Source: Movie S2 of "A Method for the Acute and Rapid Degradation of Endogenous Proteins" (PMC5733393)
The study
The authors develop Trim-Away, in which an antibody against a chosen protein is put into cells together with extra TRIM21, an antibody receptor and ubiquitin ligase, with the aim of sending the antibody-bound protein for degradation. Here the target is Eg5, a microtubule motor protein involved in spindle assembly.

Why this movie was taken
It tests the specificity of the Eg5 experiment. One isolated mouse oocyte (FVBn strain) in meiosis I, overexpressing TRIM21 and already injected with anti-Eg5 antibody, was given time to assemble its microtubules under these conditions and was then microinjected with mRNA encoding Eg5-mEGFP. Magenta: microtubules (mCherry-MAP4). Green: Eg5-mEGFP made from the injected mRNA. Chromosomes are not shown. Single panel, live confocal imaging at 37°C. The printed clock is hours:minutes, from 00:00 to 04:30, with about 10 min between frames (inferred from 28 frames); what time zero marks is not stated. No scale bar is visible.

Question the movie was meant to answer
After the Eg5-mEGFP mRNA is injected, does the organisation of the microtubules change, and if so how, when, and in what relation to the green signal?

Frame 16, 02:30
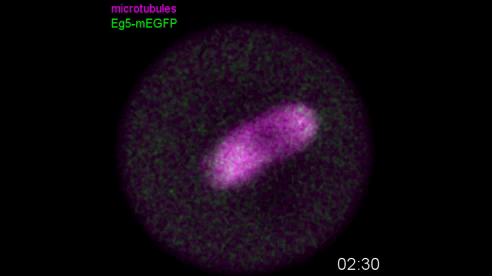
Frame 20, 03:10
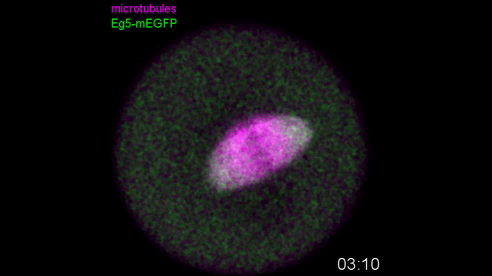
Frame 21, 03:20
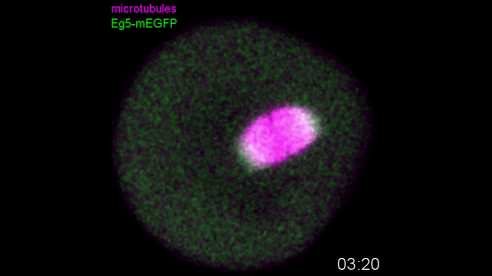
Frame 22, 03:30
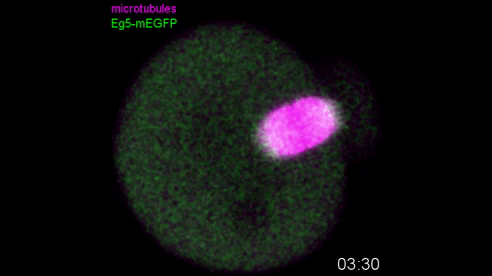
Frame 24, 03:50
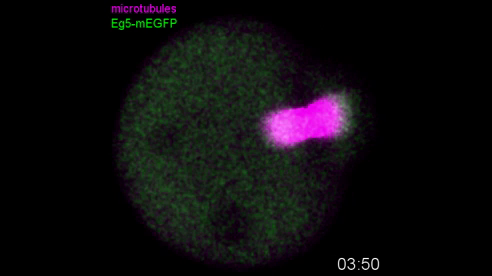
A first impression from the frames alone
MAP4 and Eg5 on the spindle change in opposite directions in sequence, possibly reading out falling Cdk1 activity. Seen: mCherry-MAP4 jumps to the display ceiling between 03:10 and 03:20, and polar Eg5-mEGFP drops between 03:30 and 03:40. Known: Cdk1 phosphorylation weakens MAP4's microtubule-stabilising activity and strengthens Eg5's microtubule binding in other cells. Inference: one fall in Cdk1 activity could raise MAP4 binding first and release Eg5 about 20 minutes later, implying different dephosphorylation thresholds. The notes treated the MAP4 jump mainly as packing. Real polymer gain, compaction or focus could also explain it.

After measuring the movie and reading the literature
Spindle brightens, then motor signal dips, at anaphase
In one rescued mouse egg cell starting to divide, the spindle abruptly shrinks and its microtubule label hits the display ceiling, and 20 minutes later the Eg5 motor signal drops by about a third at the egg-side pole before partly returning; both resemble known anaphase behaviour, and nothing in the movie tests whether one falling kinase activity times them.

First, the limits. This is one oocyte and one division. Cdk1, tubulin and chromosomes were not imaged, and MAP4 is clipped just when it matters, so the proposed mechanism is untested and cannot be tested here.

Both changes the first reader saw are present. Between 03:10 and 03:20 the clipped share of the MAP4-labelled spindle rises from 3% to 49%, with steady cytoplasm. Between 03:30 and 03:40 Eg5-mEGFP at the egg-side pole falls by 34-39%, whichever disc size or background is used, while cytoplasmic Eg5 is unchanged.

The MAP4 step coincides with the spindle shrinking to about two thirds of its estimated volume. Concentrating the same label predicts 47-49% clipped pixels; 57-62% are observed. Shrinkage therefore probably supplies most of that one step. It does not supply the whole rise: between 02:40 and 03:00 the spindle brightened by 21-23% with no shrinkage, and it stayed as bright at 03:10 while swelling. A gradual gain of microtubules or of MAP4 binding must be added, and the two cannot be separated. It also means there is no sharp MAP4 switch from which to time a 20-minute gap between thresholds.

Anaphase brightening is not peculiar to this rescue. Fig. S6A shows it by eye in both oocytes displayed, with another fluorophore. Fig. 3E ends before the event, and Figs. S4 and S7 do not show it.

Loss of Eg5 has a known explanation. Cdk1 strengthens Eg5 binding, and low anaphase Eg5 has been attributed to falling Cdk1; PP2A-B55 removes the phosphate in human cells. Mouse oocytes enter anaphase about 10 minutes before cyclin B1 bottoms out, and thresholds have been suggested. The sequence here is compatible with that, but summed MAP4 also falls in the same frame and the spindle turns, so fewer pole microtubules or tilt could contribute, especially at the outer pole.

The first reader missed a later rise. By 04:30 the egg-side Eg5 peak is back to 77-99% of its earlier value, but the half-spindle total reaches only 55-69%, and with another background hardly rises. The polar-body pole does not recover. Returning Cdk1, continued Eg5 synthesis and refocusing all remain possible.

The spindle also shortens where controls lengthen by about 24%.

What is left as new is a paired MAP4 and Eg5 record in one rescued oocyte: a new case of known anaphase behaviour, not evidence for separate kinase thresholds.

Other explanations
1. Two Cdk1 or phosphatase thresholds, MAP4 then Eg5 (the first reader's). Untested. For: order and 20-min spacing in 1 of 1 oocyte; gradual MAP4 gain before the jump; ordered dephosphorylation in human cells; anaphase begins about 10 min before the cyclin B1 minimum in mouse oocytes and thresholds are proposed. Against: the abrupt step coincides with shrinkage, and the slow rise gives no clear switch time, so the 20-min interval is not a measured threshold gap. About 12%. 2. Real polymer gain, including midzone filling, without a change in MAP4 affinity. For: brightening without shrinkage, frames 17-20; 1.62 needed against 1.47; equatorial trough disappears. Not separable from MAP4 binding. About 55% as a contributor. 3. Fewer pole microtubules or reorganisation lowers Eg5. For: the spindle narrows and summed red falls 739 to 613 in the same frame, inner half 364 to 317. Against: red at the inner Eg5 peak stays near 230, but clipped, so weak. About 30%. 4. Focus, tilt or polar body entry. For: spindle axis turns from 23 to 15 degrees at frames 22-23, cell outline area falls later. Against at the inner pole: cytoplasm unchanged. About 15% for the inner pole, 35% contribution at the outer. 5. Residual Trim-Away of Eg5-mEGFP: a cytoplasmic fall is not seen with the drop; about 5%. For the later rise: continuing Eg5 synthesis, refocusing or spindle II assembly could explain it as well as Cdk1 return.

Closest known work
Nearest: PMC2592692 (opened). Same: Cdk1 phosphorylation strengthens Eg5 binding to microtubules, and low Eg5 on anaphase spindles is attributed to falling Cdk1. Differs: Xenopus protein in vitro and in egg extract; in the passages read, no MAP4 pairing and no oocyte time course. PMC5431654 (opened): PP2A-B55alpha dephosphorylates EG5 Thr926 at mitotic exit in human cells; no MAP4 comparison in the passages read. PMC6168559 (opened): mouse oocyte Cdk1 timing and proposed thresholds; no Eg5 found by search. PMC7341875 (opened): control anaphase spindles elongate by 24%, unlike here. PMC7529458 (opened): ordered dephosphorylation; the passages returned name neither MAP4 nor Eg5. PMC12457643 (opened): KIF11 dose and EGFP-MAP4 in mouse oocytes; no anaphase Eg5 time course in passages read. The Cdk1-MAP4 link is background knowledge; searches 11 and 21 did not return its primary paper. Left as new: only the paired MAP4 and Eg5 time course, with a partial Eg5 return, in one rescued oocyte.

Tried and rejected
Otsu-mask intensities: threshold shifts with brightness, replaced by fixed masks. Outer-half Eg5 sums: mask spills outside the cell and gives negative values. Gain change and bleaching at the key frames: rejected, cytoplasm steady; slow cytoplasmic dimming after frame 22 remains. Compaction as the sole cause of MAP4 brightening: rejected by unclipped frames 17-20. Full Eg5 recovery: rejected for total signal, kept for the pole peak. mmc6 as a control: no microtubule channel. Positive check: the same segmentation detects the visible rescue, spindle length 65 to 105 px at frames 10-11.

